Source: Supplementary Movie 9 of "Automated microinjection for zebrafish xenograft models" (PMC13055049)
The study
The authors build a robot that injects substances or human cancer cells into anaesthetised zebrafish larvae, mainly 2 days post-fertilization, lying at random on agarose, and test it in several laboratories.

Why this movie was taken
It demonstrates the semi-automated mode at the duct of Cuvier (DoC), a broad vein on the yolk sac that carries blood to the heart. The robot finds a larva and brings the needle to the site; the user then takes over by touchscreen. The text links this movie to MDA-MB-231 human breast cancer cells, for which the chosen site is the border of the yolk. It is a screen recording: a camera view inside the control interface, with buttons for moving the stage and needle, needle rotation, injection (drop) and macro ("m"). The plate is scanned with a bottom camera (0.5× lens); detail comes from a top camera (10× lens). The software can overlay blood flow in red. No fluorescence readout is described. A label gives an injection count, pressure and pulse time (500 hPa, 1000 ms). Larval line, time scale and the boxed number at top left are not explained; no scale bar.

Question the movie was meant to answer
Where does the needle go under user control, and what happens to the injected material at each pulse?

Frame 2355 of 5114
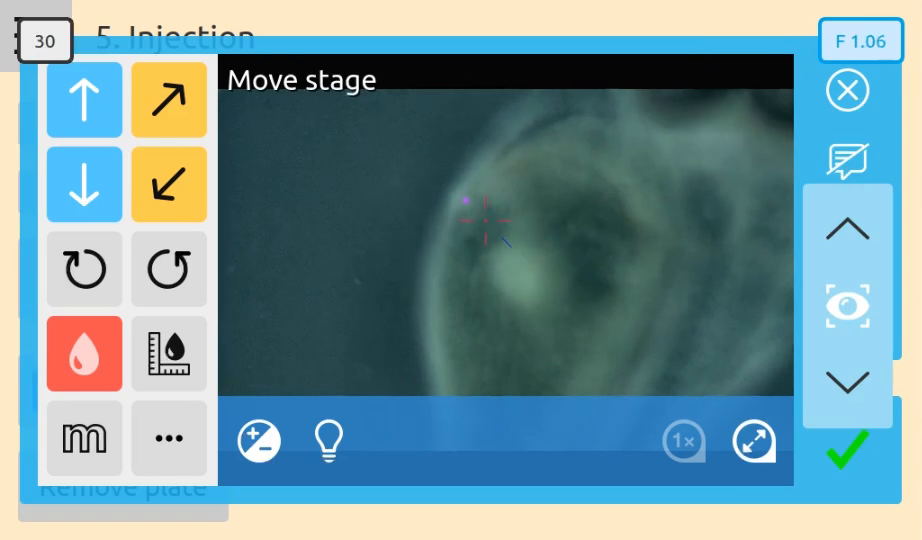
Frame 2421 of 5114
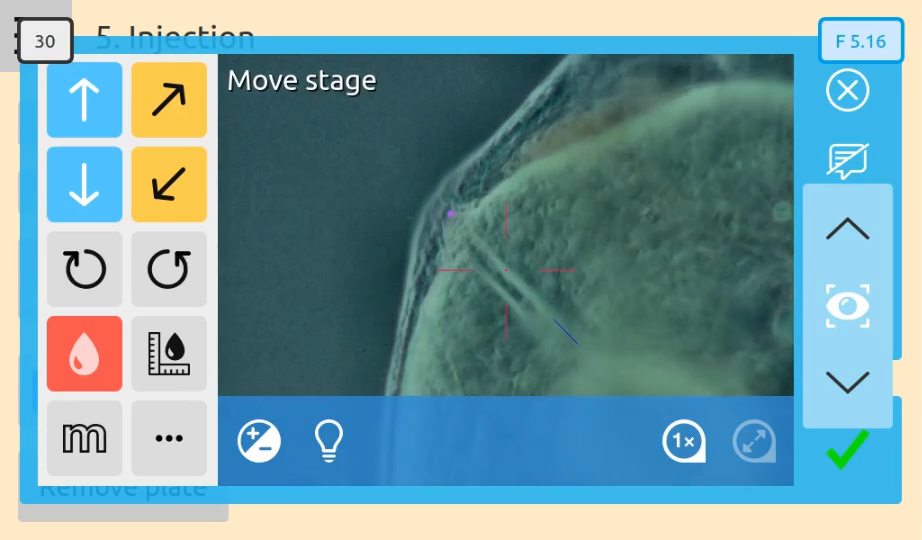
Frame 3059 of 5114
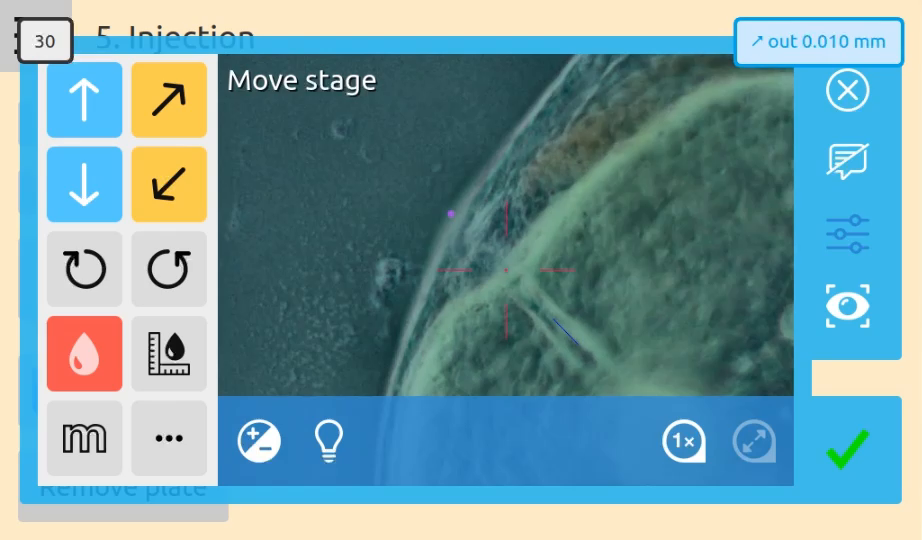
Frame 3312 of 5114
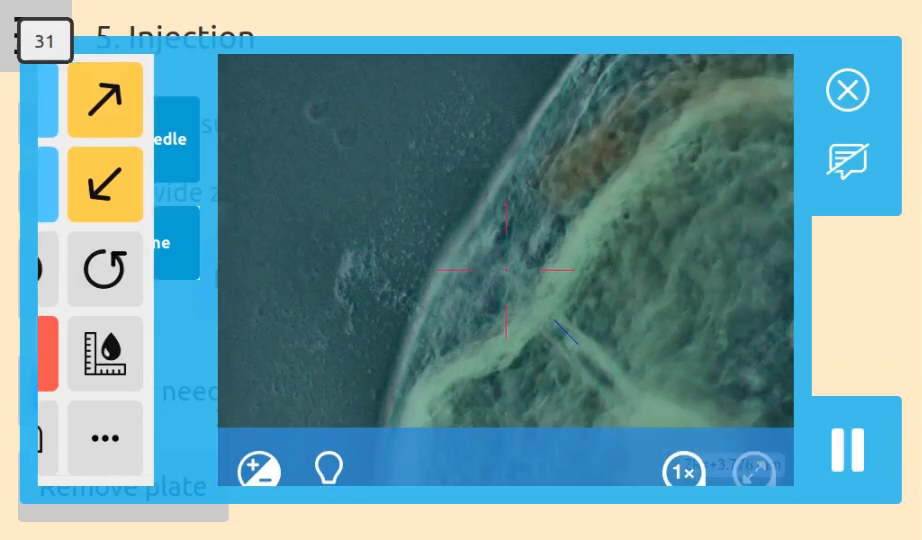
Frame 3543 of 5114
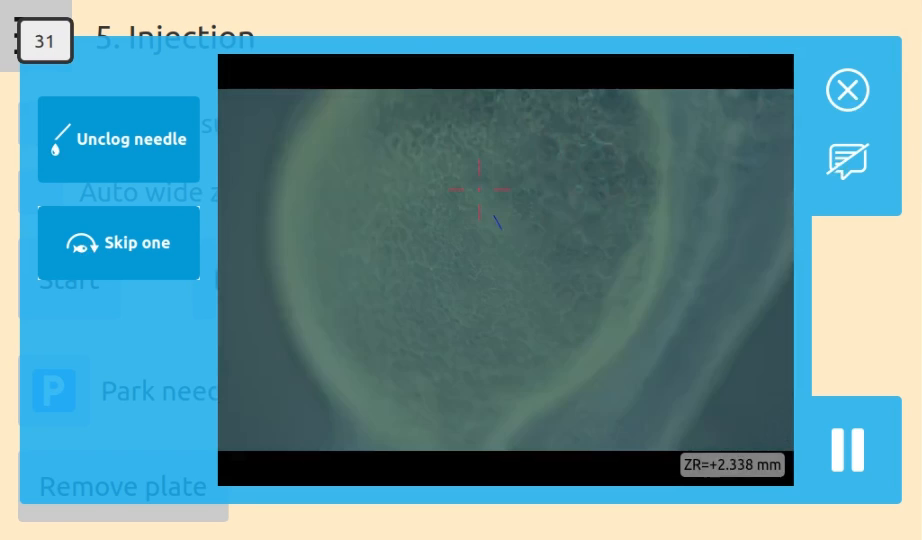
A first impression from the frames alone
Granular material appears outside the skin and moves away from it: possible exit hole on the far side. Seen: at first focus the medium beside the tented membrane is nearly empty (2421). Faint smudges follow during the first pulses (2480-2625), then a clump and scattered grains (2771-2917). Another clump touches the membrane near the tip at 2917, is separate from it by 3059, and is farther away and looser by 3209, while the membrane hardly changes place in the close-ups. A shift of the larva alone does not explain the widening gap. Inference: the tip may have passed through or torn the tented outer skin, so early pulses went into the medium. Withdrawal would then bring the tip back inside. This would explain the weak early filling without a blocked tip. Focus changes and settled debris remain real alternatives.

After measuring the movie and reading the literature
Injected material escapes outside one larva during injection
In one of the three zebrafish larvae in this film, particles appeared in the water beside the needle tip when injection began and kept spreading outward as pulses continued, so part of the ejected material was probably lost, although no hole is seen and the particles are unidentified.

In 1 of 3 larvae in Movie 9 (label 30), material appears in the water beside the larva during injection and spreads away. What could not be tested comes first: no hole is resolved, the particles carry no label, the amount released per pulse was not measured, and no other movie shows cells injected into the DoC.

The user drives the needle in, the outer skin is tented, and focus is last set at about 2413. Until 3295 the labels seen are only 'inject' and 'out'. The flank is clear beforehand. A blur appears next to the skin at 2431, one kept frame before the first pulse label at 2440, and travels off. The label may lag the pulse, but that is untested. More blurs, a clump and grains follow; at 2881-2899 a new clump bulges from the skin and leaves it. With the skin at x=425, it goes from 415 to 384 between 2899 and 3034, which rules out larval movement for that stretch.

Particles fan out from the skin side near the tip, and move faster in the first 18 frames after a pulse label than at 27-45 frames (1.6-1.7 against 1.0-1.1 px per 9 frames; p=0.025, ten pulses, one animal). Against a strict pulse link, drift continues between pulses, speed recovers to 1.30 late in the cycle (n=4), and upper-box texture rises once instead of stepwise. The fitted source wanders and is biased toward the particles. Larvae 29 and 31 show no cloud by eye, but blob counts are too noisy to confirm this and larva 31 was mostly under another lamp.

An opening near the tip fits best (0.55). Backflow from the entry hole round the flank is not excluded (0.25). Escape goes on after several withdrawals, while the inner space widens. This fits a lasting opening better than a tip that was outside and was brought back in. Particle identity is open.

The text, Fig. 3 and the supplement text do not mention escape in the parts read; Figs 1, 2, 4 and 5 were not opened. The nearest opened paper describes misdelivery after over-insertion in ventricle injection, and a DoC study discards badly injected larvae. This is a real but ordinary injection failure, seen once. Labelled cells counted inside and outside per pulse at fixed focus would settle cause and dose.

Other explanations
1) Backflow along the shaft, out of the entry hole, over the larva and off its flank: about 0.25. For: smears begin blurred and sharpen as if settling. Against: fan shape and membrane-hugging clump beside the tip; but flow round the larva could also fan out, so not excluded. 2) Old debris coming into focus or shifted: about 0.05. Against: no focus label, new objects in sequence, static membrane while the clump moves. Some features do sharpen or blur at 'out' steps, so part of the visibility change is focus. 3) Loose particles carried by flow in the thin water film described in Methods: about 0.05-0.1 as the whole story; likely contributes to drift between pulses. 4) Host blood, yolk or cell debris rather than intact tumour cells: open. Outside texture width about 4-6 px versus 8-10 px inside; background alone gave 5.0 px, so this size comparison is weak.

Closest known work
Nearest opened: PMC2791086, zebrafish brain ventricle injection, where a needle inserted too far puts dye outside the ventricle and in the yolk. Same: over-insertion misdelivers. Different: dye, brain, stays in the embryo. Left as new: only a filmed single case of escape to the outside during cell injection at the yolk border. PMC10599014 (opened): DoC injection of breast cancer cells, improperly injected larvae discarded; no leakage in matched passages. PMC10825123 and PMC12510664 (keyword search inside only): no match for leak/backflow words. PMC3978640 (DoC injection, ten Dijke-type assay) seen only as abstract, not opened.

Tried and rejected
Texture in the lower-left box of larva 30 was dominated by membrane and screen text. Membrane tracing by threshold failed at several rows. LoG blob counts do not separate the larvae cleanly: larva 30 57 (2422), 29 (2476), 280 (3061), 137 (3295); larva 29 66-131, starting at 131, so above larva 30's early counts; larva 31 56-97 under the first lamp and 0-1 under the second. They are noise-dominated and only the rise to 280 is suggestive, partly a focus gain at 'out'. Larva 31 is therefore a weak control by count; its absence is judged by eye in bright field, where pale grains may show less. Larva 29 had fewer visible changes inside and is likewise judged by eye. Yolk phase correlation gave about 2 px at 'out' and no pixel scale. Late grain tracking scores fell to 0.46-0.65.

